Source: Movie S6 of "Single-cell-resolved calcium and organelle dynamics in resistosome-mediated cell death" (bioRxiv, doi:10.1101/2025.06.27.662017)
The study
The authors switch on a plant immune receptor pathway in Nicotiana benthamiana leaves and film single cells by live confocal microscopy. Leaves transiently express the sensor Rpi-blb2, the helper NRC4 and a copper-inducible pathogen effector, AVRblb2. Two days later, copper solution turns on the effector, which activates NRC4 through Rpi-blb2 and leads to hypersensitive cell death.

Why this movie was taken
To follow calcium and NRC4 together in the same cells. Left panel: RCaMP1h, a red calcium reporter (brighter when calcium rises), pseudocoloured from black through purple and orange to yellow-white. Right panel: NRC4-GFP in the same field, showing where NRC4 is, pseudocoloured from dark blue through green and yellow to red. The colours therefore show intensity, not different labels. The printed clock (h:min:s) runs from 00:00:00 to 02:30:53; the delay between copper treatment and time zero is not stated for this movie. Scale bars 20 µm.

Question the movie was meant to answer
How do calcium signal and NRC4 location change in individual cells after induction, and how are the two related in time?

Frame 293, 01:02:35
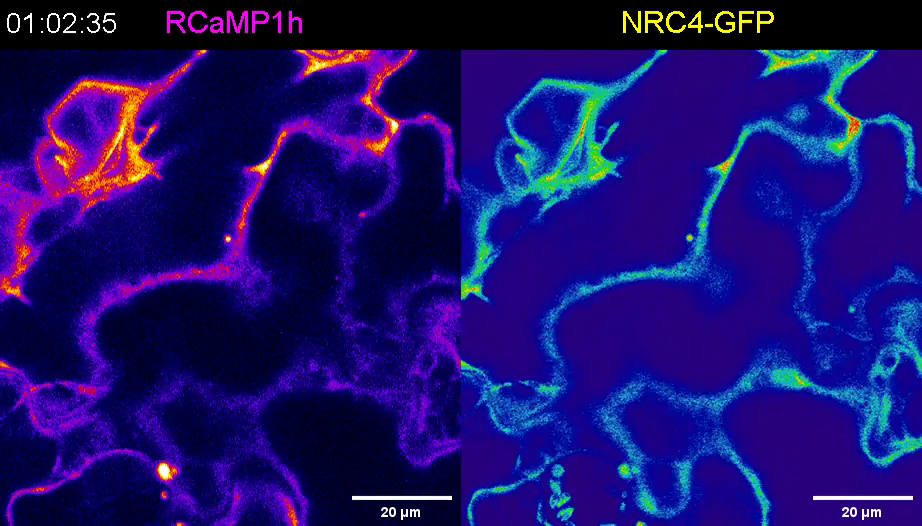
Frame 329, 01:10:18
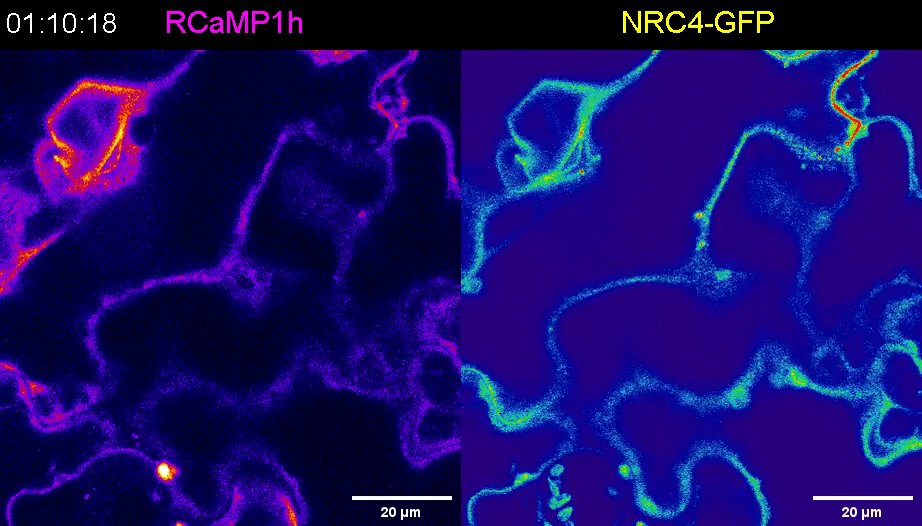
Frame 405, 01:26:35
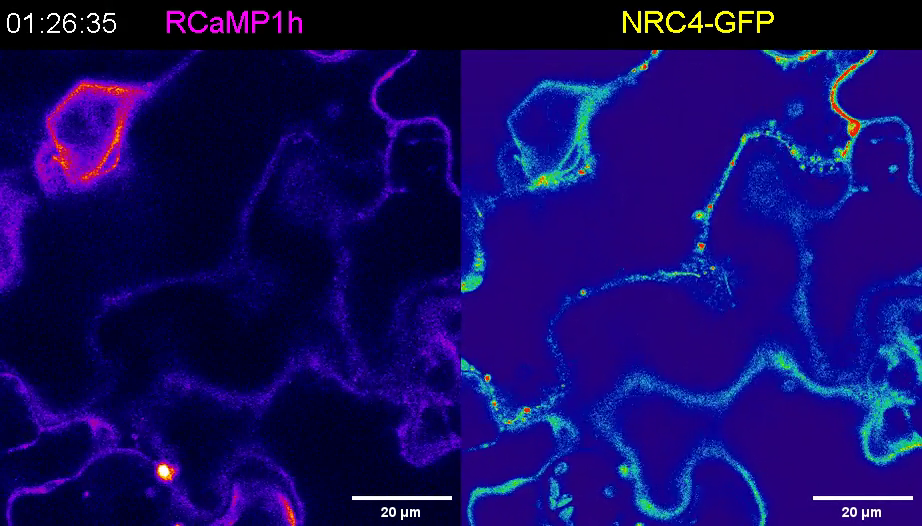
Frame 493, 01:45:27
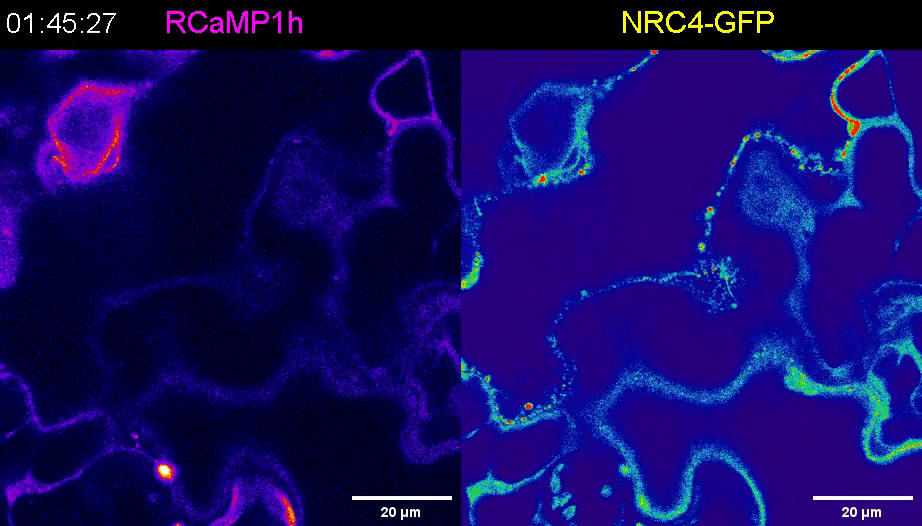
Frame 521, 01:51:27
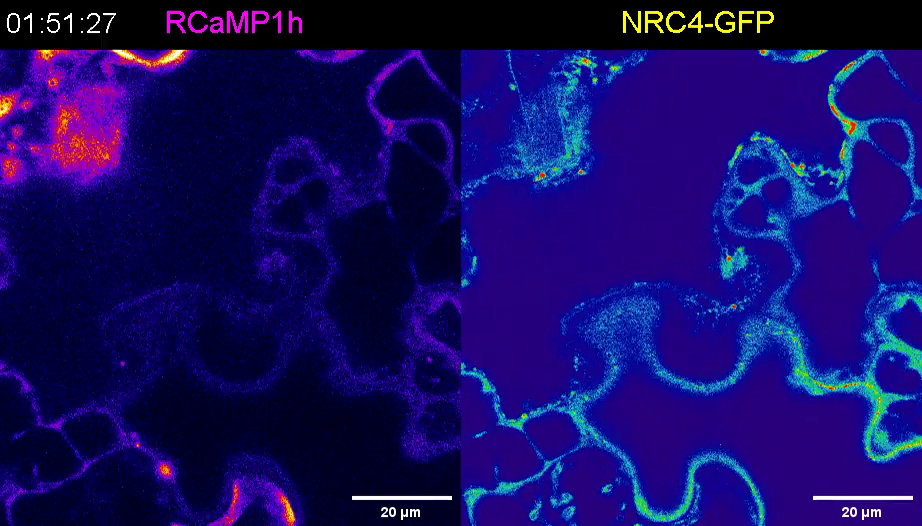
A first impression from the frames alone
Foamy cytoplasm is followed by NRC4 threads and dots at one junction. Frames: at about 01:08-01:12 the RCaMP1h patch here shows small dark holes, like vesicle-filled or netlike cytoplasm. From about 01:22 NRC4-GFP shows fine radiating threads there, which become a dense patch of dots and short threads by 01:43. Inference: this may be a face-on view of the upper cell's surface, with NRC4 arranged along cortical ER, microtubules, wall-attached membrane threads or its own filaments. Thread-like NRC4 is not covered by the background.

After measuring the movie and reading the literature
Known NRC4 threads, glimpsed earlier through focus jumps
In one dying leaf cell, the immune protein NRC4 forms fixed threads and dots on a surface patch, as the authors already report in other movies; brief jumps of the imaging plane show the threads were there about six minutes before the first reader dated them.

Tests that could not be run come first: Movie S6 has no z-stack and no membrane, ER or microtubule marker, and no free-GFP movie was examined. What the threads lie on, and what causes them, is untested here. Everything about this junction rests on one cell.

The first reader described foam, then threads, then a dense patch of NRC4 dots. The patch belongs to the activated upper cell: it brightens with that cell's calcium rise (83 to 147; wall 116 to 202) while two neighbouring regions stay flat. A face-on view of its surface fits.

The threads and dots are real. The patch's GFP texture matches its final pattern at 0.12 on average in 159 earlier frames (maximum 0.39), but at 0.54 by 01:15:52, and the thread then stays put. None is visible at 01:10:18. They were therefore present about six minutes before the reader's 01:22.

The apparent gradual build-up needs caution. The dense pattern flashes up at frame 355 (brightness 2, 46, 9 in successive sampled frames) and at 409. At 355 the disturbance is a horizontal band of scan rows crossing unrelated cells in both channels, as a jump of the sample or plane during the scan would give. Of the eight largest brightness jumps, three show such a band in both channels and one in RCaMP1h only; four do not, and over all frames there is no correlation with changes elsewhere (-0.03). So the flashes at 351, 355 and 409 are probably plane jumps, but the rise after about 01:33 may mix drift with real condensation.

The foam is weak evidence. The holes have no more contrast than at the start; they become fixed (lag-5 correlation about 0.3 to 0.67), a change already under way at the calcium rise. This fits the streaming arrest the authors report.

Clear threads recur in two of five opened movies, S3 and S13. S12 gives mainly network, S14 none that I could see, and the NRC4-3A mutant in S1 dots only. In S13, NRC4 matches the earlier microtubule pattern at up to 0.30, against at most 0.07 for shifted controls; but 0.16 was present beforehand, so bleed-through is possible.

The source preprint already reports immobile NRC4 filaments and their relation to former microtubules (Figs 2B, S3A, S9C-D). Figs 3, S4 and S5D quantify calcium and NRC4 without showing threads at this junction. Other papers I opened show membrane puncta, or purified NRC2 filaments in vitro. What remains is an unannotated example, and a caution that plane jumps can mimic assembly in single-plane movies.

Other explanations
(1) Obliquely cut membrane folds: about 8%. For: single plane, curved surface. Against: fixed narrow threads, same look on flat cortex in S3 and S13. 
(2) Dots and threads really accumulate over 20 min, as the main cause of the build-up: about 35%. For: match climbs through 437-485; 4 of 8 large jumps lack a scan-row band; dots crisper at 409. Against: the pattern, at higher brightness, is already exposed at 355 and 409; the neighbour lobe brightens too. 
(3) Threads lie on ER: about 10%. Against: in S14 ER is broken into dots when NRC4 puncta appear and no long ER tubules remain (1 movie). 
(4) Foam causes or templates threads: under 5%. Against: hole contrast ordinary; in S13 the holey network follows the threads (frames 28-36, then 45-50). 
(5) Compression or display artefact as the whole cause: under 3%; pattern lasts over 100 frames.

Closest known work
Nearest: the source preprint 10.1101/2025.06.27.662017 (opened): same protein, system, thread pattern and microtubule alignment. Left as new: only this unannotated junction and the persistent RCaMP1h holes in one cell. 
PMC9975940 (opened, keyword passages): activated NRC2-EEE-GFP forms membrane puncta; no NLR threads in the passages returned. 
PMC10410763 (opened, keyword passages): NRG1.1 puncta at the plasma membrane, cites NRC4 puncta; no filaments returned. 
PMC11338831 (opened, keyword passages): purified tomato NRC2 forms filaments when concentrated in vitro; differs in helper and in being outside cells. 
PMC11540030 (abstract in search only): activated NRC2 hexamer.

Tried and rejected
My earlier claim that the build-up is 'mostly' focus is narrowed: the scan-row test supports 3 of the 8 largest jumps in both channels (351, 355, 409), 1 in RCaMP1h only (367), and not the other 4; overall correlation -0.03. The neighbour lobe does not brighten in flash frames (10.0 at 355, 8.8 at 409), which looked contrary; at 355 it lies above the affected rows for the most part, so it is uninformative there. 
Hue-based GFP intensity was blocky. GFP windows for the main movie in checks were misplaced by 100 px; discarded and redone in a check. First S13 correlation (0.45-0.58) was inflated by the cell edge; a check uses an eroded mask. Hole contrast as evidence of new foam was rejected.

